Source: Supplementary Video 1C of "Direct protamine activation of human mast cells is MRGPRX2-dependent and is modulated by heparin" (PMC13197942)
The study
The authors test whether protamine, a polybasic drug used to reverse heparin after cardiac surgery, acts on mast cells, whether the receptor MRGPRX2 is involved, and whether heparin, which complexes with protamine, alters the response. Most assays use the human LAD2 mast cell line; the movies use purified rat peritoneal mast cells.

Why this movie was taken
It is one of three live recordings of these cells (protamine alone, protamine:heparin 1:1, and 1:2). This one is the 1:2 condition, with protamine at 15 µg/mL and heparin in excess. The cells come from male Sprague-Dawley rats, were purified on Percoll (>95% purity) and sit in a chamber slide. Single greyscale panel, apparently transmitted light, with no fluorescent marker described; Leica SP5 microscope. Images were taken every 2 s for up to 60 s following stimulus addition; the printed clock runs from 0 to 34 s in the usable frames. Scale bar 20 µm.

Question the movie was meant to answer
Do the mast cells degranulate, or change in appearance in any other way, when exposed to protamine together with this amount of heparin?

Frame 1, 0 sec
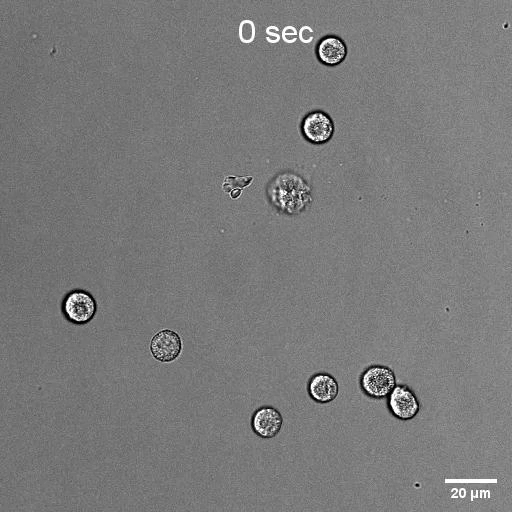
These are rat peritoneal mast cells, each packed with secretory granules in which histamine and proteases are held on a heparin-rich proteoglycan core. In mast cells generally, polybasic secretagogues can act through MRGPRX2 or its rodent counterparts (Mrgprb3 in rat, PMC8122879), and G-protein and calcium signalling then drives granule fusion with the plasma membrane and with other granules. In rat peritoneal cells this can roughen the surface and expel granule matrix within seconds. Protamine is strongly cationic, so the excess polyanionic heparin here could mask the charges it needs to engage the cell; the experiment asks whether the complex still triggers secretion.

At clock zero most cells look loaded and unfired: seven of nine are compact, about 12–13 µm across, with smooth outlines and dense granular interiors that refract strongly. Two of these touch, and one of that pair is oval and slightly uneven near the contact. The other two already differ. One, near the irregular fragment, is about 17 µm wide, coarse and ragged-edged, as expected of a cell that has degranulated, although injury or a different focal level could contribute. Another is round but pale and finely granular, perhaps from lost membrane integrity. Both states arose before the first frame, and no frame precedes addition of the complex, so their cause is open; the intact cells provide the test.

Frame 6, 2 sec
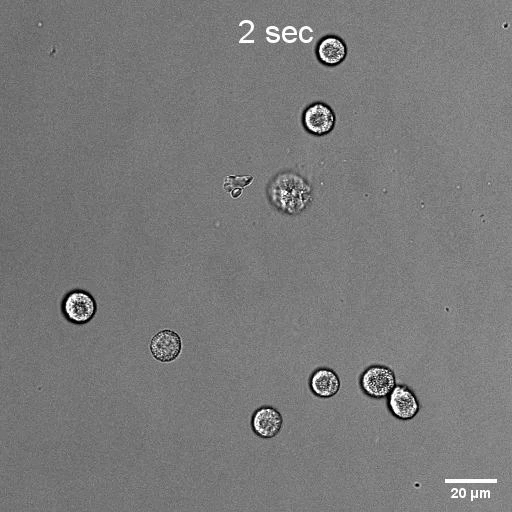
None of the seven loaded mast cells has begun to secrete: each keeps its smooth outline, its size and its dense, refractile granule content, with no granule matrix appearing at the surface. Two seconds is too early to call this inhibition, because in rat peritoneal mast cells receptor signalling and the calcium rise usually take some seconds before exocytosis becomes visible, even with a strong polybasic stimulus.

Two intact cells shift the same way, the one nearest the ragged cell by about 3 µm and the one beside the touching pair by about 2 µm, without changing shape. Rounded mast cells do not crawl this fast, and small free particles are also displaced, so these cells are probably loosely attached and carried by fluid movement, perhaps from adding the stimulus. The ragged cell and the pale cell look the same as before, which supports treating both as pre-existing states.

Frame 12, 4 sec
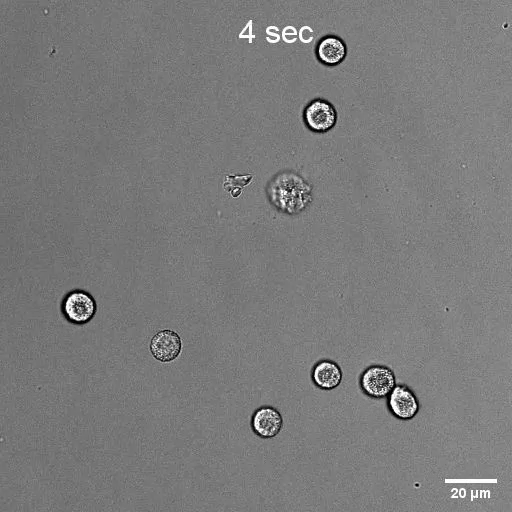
The loaded mast cells still hold their granules at 4 seconds. All seven keep the same diameter and dense, refractile interior, and no granule matrix appears at any cell edge, so there is no sign of the granule-to-membrane fusion that would roughen the surface. This is still early enough for a normal signalling delay, so it does not yet show that heparin has blocked protamine.

The same two intact cells keep drifting: the one beside the touching pair moves about 3 µm and the one nearest the ragged cell about 1 µm, while their neighbours stay put. This fits weak attachment in residual flow. The granule pattern looks rearranged in both moving cells but not in the settled ones, probably because the moving cells rolled or shifted in focus, since their outlines and sizes are unchanged.

The oval cell of the touching pair keeps its uneven shape near the contact, so that is not a new response.

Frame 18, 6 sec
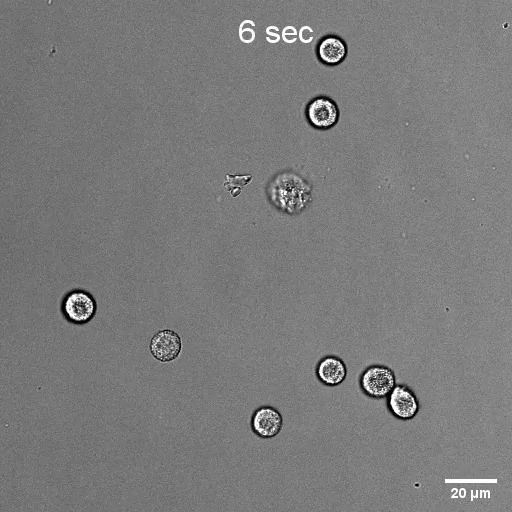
The seven loaded mast cells still show no sign of exocytosis at 6 seconds. Their diameters and outlines hold, their dense granule content stays inside, and no matrix collects at any cell edge. Signalling upstream of fusion could already be under way, since calcium cannot be seen here, so weak receptor engagement and a delayed response both remain possible.

The two loosely held cells continue in the same direction, the one nearest the ragged cell by about 1.7 µm and the one beside the touching pair by about 2 µm. The first now shows a more even bright ring around a darker centre; rolling or a slight focus change explains this better than granule loss, because its size and smooth rim are unchanged. Small particles in the medium have also moved, supporting flow. They could be debris, protamine–heparin aggregates or old granule remnants, but none is seen leaving a loaded cell.

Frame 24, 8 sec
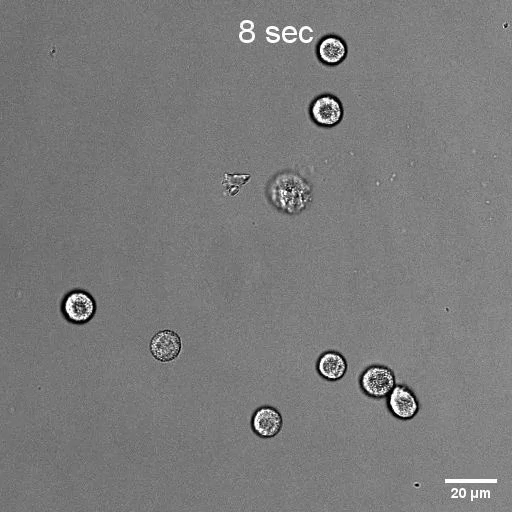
The loaded mast cells are still retaining their granules at 8 seconds. All seven keep their diameter, rim and dense interior, and none has roughened or shed matrix. This does not yet separate a blocked response from a normal delay, because in the companion recording of protamine alone the cells are also smooth-edged at 8 seconds.

The two weakly attached cells are carried another 2 µm or so each. In the one nearest the ragged cell, the even ring seen at 6 seconds is uneven again while its size is unchanged, which supports rolling or refocusing over granule loss.

More fine particles now lie beyond the ragged cell. The faint blurred material at that cell's edge, already there at 2 seconds, looks brighter; it is probably old granule matrix still held at the surface, perhaps with a particle passing through focus. The body of the ragged cell is unchanged, so this does not show new secretion. The irregular fragment shifts under 1 µm, sideways against the nearby drifting cell, so local movement is not one uniform flow.

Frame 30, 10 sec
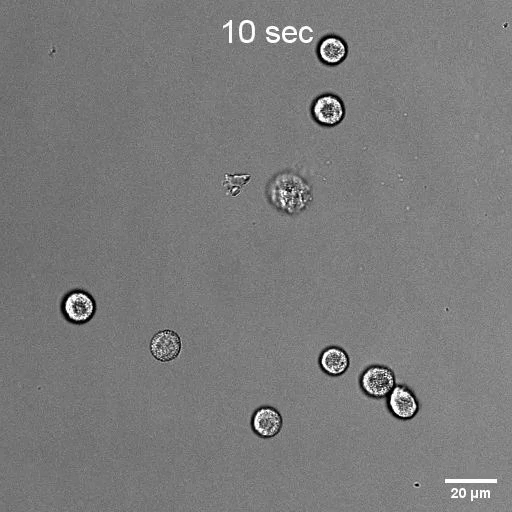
The seven loaded mast cells remain unfired at 10 seconds: none has swollen, roughened or released granule matrix, and the refractile granules still fill each cell. The five settled cells, including the touching pair, give the clearest evidence because they have kept the same outline and granule texture. Heparin masking protamine's positive charges would look like this, but so would an ordinary delay: in the companion protamine-alone recording the cells in full view are still smooth-edged at 10 seconds, with at most one starting to coarsen inside.

The cell beside the touching pair is carried about 2 µm further and its granules again appear in a new arrangement inside an unchanged rim, which fits rolling. The cell nearest the ragged one moves less than 1 µm, so its drift is slowing. Near the ragged cell, the free particles have changed position, whereas the faint blurred material at its edge stays where it was, as expected of matrix tethered to the cell; the ragged and pale cells are unchanged.

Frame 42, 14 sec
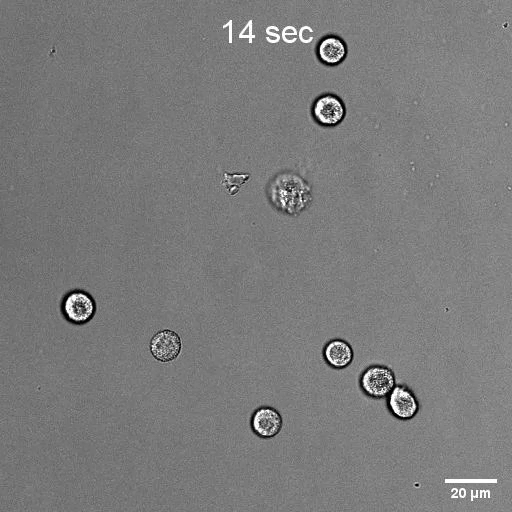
The seven loaded mast cells are still holding their granules at 14 seconds. Individual rat mast cells often fire after different delays, so a partial response could show as one or two cells changing while others stay quiet. In the companion protamine-alone recording the first sign is inside the cell: by 14 seconds a few cells have coarse, blotchy granules within a still-smooth rim, probably from granules swelling or fusing. None does so here. The five settled cells keep nearly the same granule pattern, and every rim and diameter persists. Because outlines are still mostly smooth at this time with protamine alone, slower secretion remains possible.

None of the intact cells has turned pale and low in contrast like the pre-existing pale cell. Polycations can damage membranes directly, so this also gives no sign of gross permeabilisation, as expected if heparin has neutralised much of protamine's charge.

The cell beside the touching pair is carried another 3 µm or so, slightly slower than before, and its granule pattern changes again within an unchanged rim, consistent with rolling. The cell nearest the ragged one has almost stopped, probably because it has settled. Fine particles continue to shift beyond the ragged cell, which itself looks unchanged.

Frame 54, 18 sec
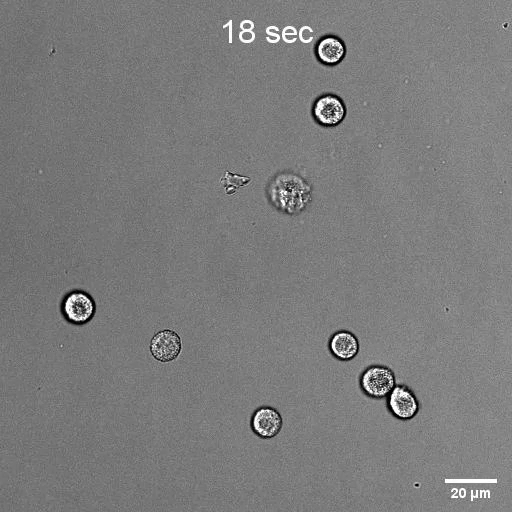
The seven loaded mast cells still retain their granules at 18 seconds, with the same outlines and dense, refractile interiors and no matrix at any edge. Compound exocytosis in rat peritoneal mast cells usually spreads through a cell within seconds once it starts, so a fully developed response would be hard to miss by now. Fusion of a few granules could still escape detection without a secretion or calcium marker. Continued quiet fits heparin keeping protamine from activating the receptor, but it does not identify the blocked step.

The cell beside the touching pair is carried nearly 4 µm further, at a fairly steady 1 µm per second, so its slowing at 14 seconds did not persist. It passes its neighbours without touching them and keeps a smooth rim. The cell nearest the ragged one remains settled. The irregular fragment tilts slightly and fewer fine particles stay in focus, while the ragged and pale cells are unchanged, so passive movement accounts for what differs.

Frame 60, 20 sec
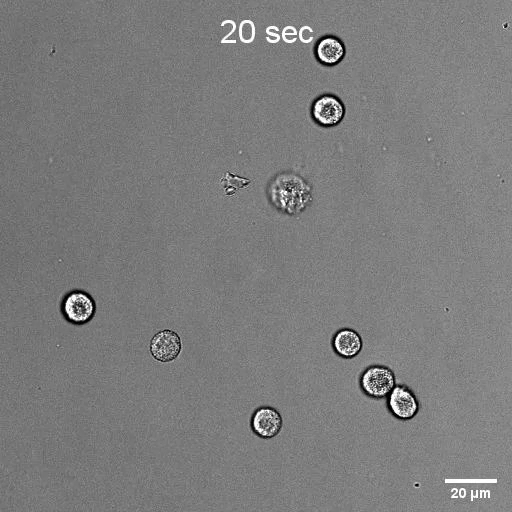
The seven loaded mast cells are still unfired at 20 seconds. Their granules stay densely packed inside unchanged outlines, with no matrix at any surface and no cell turning pale. Two more seconds without a response add only modestly to the case that heparin-bound protamine is a poor trigger, and they cannot exclude small-scale fusion or a later response.

The cell beside the touching pair travels about another 1.5 µm, and its granule texture shifts again within a smooth rim. If it is rolling, it has now presented several faces, none showing a cavity or roughened patch, which argues against localised degranulation there. The cell nearest the ragged one moves only about 0.5 µm, so it is nearly settled rather than firmly fixed.

The fine particles drift in differing directions, probably carried by uneven flow and diffusion, and none can be traced to a loaded cell. The ragged and pale cells keep their earlier appearance.

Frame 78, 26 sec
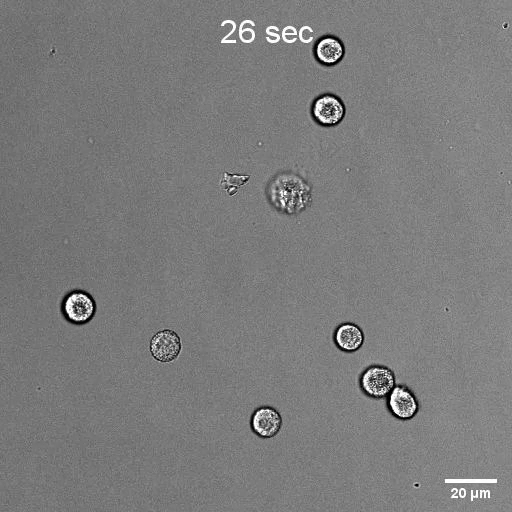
The seven loaded mast cells are still holding their granules at 26 seconds. Their rims stay smooth, their diameters hold, and no granule matrix appears at a surface or drifts away from a cell. In the companion protamine-alone recording, outlines break up from about 16 seconds and most cells in view have roughened or coarsened by this time, so silence in every loaded cell now weighs against a brisk, widespread response. This fits heparin occupying protamine's cationic sites before they reach the receptor. These particular cells receive no later positive stimulus, however, so their own competence to fire is inferred from the companion preparation.

The cell beside the touching pair drifts only about 2.5 µm in six seconds, slowing from just over 1 µm per two seconds to 0.6–0.8 µm. Fine particles in the medium are still carried several micrometres, so the cell is probably gaining a hold on the glass rather than the flow stopping. The cell nearest the ragged one has essentially stopped. The ragged and pale cells show no further change, so neither looks like an ongoing response to the complex.

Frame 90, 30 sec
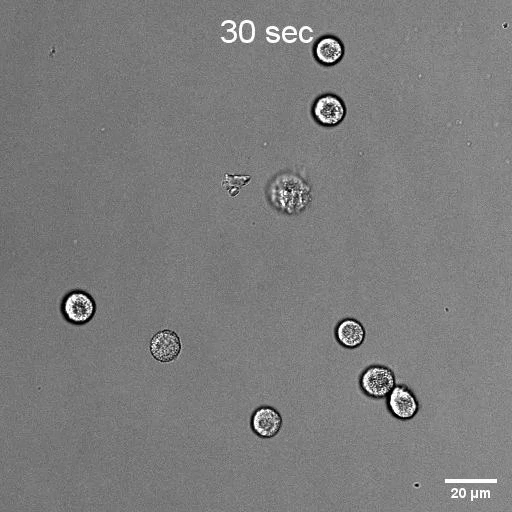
The seven loaded mast cells are still not visibly secreting at 30 seconds. Each keeps its rim, diameter and dense granule content, no matrix appears at any edge, and the uneven tip of the oval cell in the touching pair has not developed into a wider roughened zone. The quiet now extends past the time, about 28 seconds, by which every cell that can be followed in the companion protamine-alone recording has coarsened or roughened. This fits heparin keeping protamine from engaging the receptor, although fusion of a few granules would go unseen.

The cell beside the touching pair barely moves at first, then shifts just over 1 µm in the last two seconds, away from the pair. Fine particles in the medium are still carried several micrometres, so weak, intermittent attachment to the glass explains this stop and start. The cell nearest the ragged one stays settled, and the ragged and pale cells are unchanged.

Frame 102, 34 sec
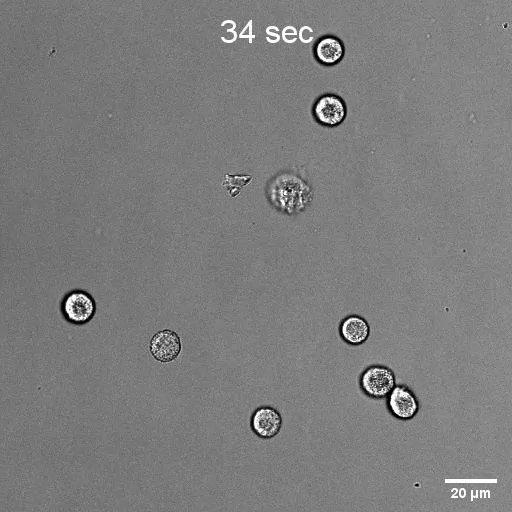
The seven loaded mast cells reach 34 seconds, the last usable time point, without visible degranulation. Each keeps its rim, diameter and dense granule content, no matrix appears outside any of them, and none has turned pale, so there is no sign of gross membrane damage either. In the companion recordings, protamine alone has by now changed every cell that can be followed, and at 1:1 heparin one cell has burst open, several have coarsened and others stay quiet, so this field is the quiet end of a graded series. The simplest explanation is that excess heparin occupies protamine's cationic sites and leaves too little free protamine to activate the rat counterpart of MRGPRX2. That remains an inference: calcium signalling, fusion of a few granules or secretion after 34 seconds would be missed here.

The cell beside the touching pair drifts about 2 µm further with a smooth rim, supporting weak, intermittent attachment. The cell nearest the ragged one shifts less than 0.5 µm. The ragged and pale cells still look much as they did at the start, so neither shows a response within the recording.

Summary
Rat peritoneal mast cells store histamine and proteases on heparin-rich proteoglycan in dense granules. In other work, polybasic compounds act through MRGPRX2 or its rodent counterparts (Mrgprb3 in rat, PMC8122879), and G-protein and calcium signalling then drives granule fusion. In the companion protamine-alone recording, granules coarsen from about 10–16 s on the clock, outlines break up from about 16 s, and every cell that can be followed has changed by 28 s.

Here, seven of nine cells were compact, smooth-rimmed and packed with refractile granules at 0 s, and all seven stayed that way through 34 s. None swelled, roughened, shed matrix or turned pale, and the five settled cells kept nearly the same granule pattern. The ragged, enlarged cell and the round, pale cell already looked different at 0 s and changed little.

Motion was the main change. The cell beside the touching pair travelled about 25 µm, and the one nearest the ragged cell moved about 8 µm, mostly by 14 s. Both kept their size and rim, so weak attachment in moving fluid is likelier than crawling or secretion. Excess heparin probably masks protamine's cationic sites, much as another polyanion, hyaluronic acid, suppresses polylysine-induced histamine release from rat mast cells (PMC2367052), but the movie shows neither binding nor signalling.

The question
No visible degranulation occurs in the seven loaded cells over 34 s, and their appearance changes only through drift and probable rolling or refocusing. Comparing 0, 14, 20 and 34 s shows this best, especially in the five settled cells. Times before about 14 s say little, because protamine alone also leaves outlines smooth until then.

The movie answers clearly for obvious degranulation in these cells and this window, but only partly for the wider question. It shows seven loaded cells, no later period, and no calcium or secretion signal, so limited fusion could be missed. The companion recordings supply the positive control: protamine alone changes every cell that can be followed, and at 1:1 one cell bursts open, several coarsen and others stay quiet by 34 s, so the response falls as heparin rises. Each is a different field, and these cells were not challenged afterwards. The delay between addition and clock zero is unstated and may differ between recordings, so very early responses in the two atypical cells cannot be excluded.

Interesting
The ragged and pale cells hold two distinct, stable states. The ragged cell looks like the one that burst open at 1:1, and faint blurred material stays at its edge throughout, so it has probably degranulated, spontaneously, during handling or just after addition; the pale cell may have lost membrane integrity. I am moderately sure they differ from the loaded cells, but unsure why. Recording before addition, with a viability dye and annexin V or avidin to mark exposed granule contents, would separate these causes.

Two loaded cells moved while five stayed nearly still, and their granule patterns rearranged as they went. Adhesion to the glass may vary between cells; I am fairly sure of passive motion, since cells also drift in both companion recordings, and less sure of rolling. Controlled flow, vehicle addition and adhesion-promoting coatings would test this.

Fine particles drifted through the medium, visible near the ragged cell and elsewhere. They could be protamine–heparin aggregates, old granule remnants or debris, and I cannot tell which. Labelled protamine, cell-free mixtures and heparin-only controls would identify them and show whether complexes reach the cell surface.

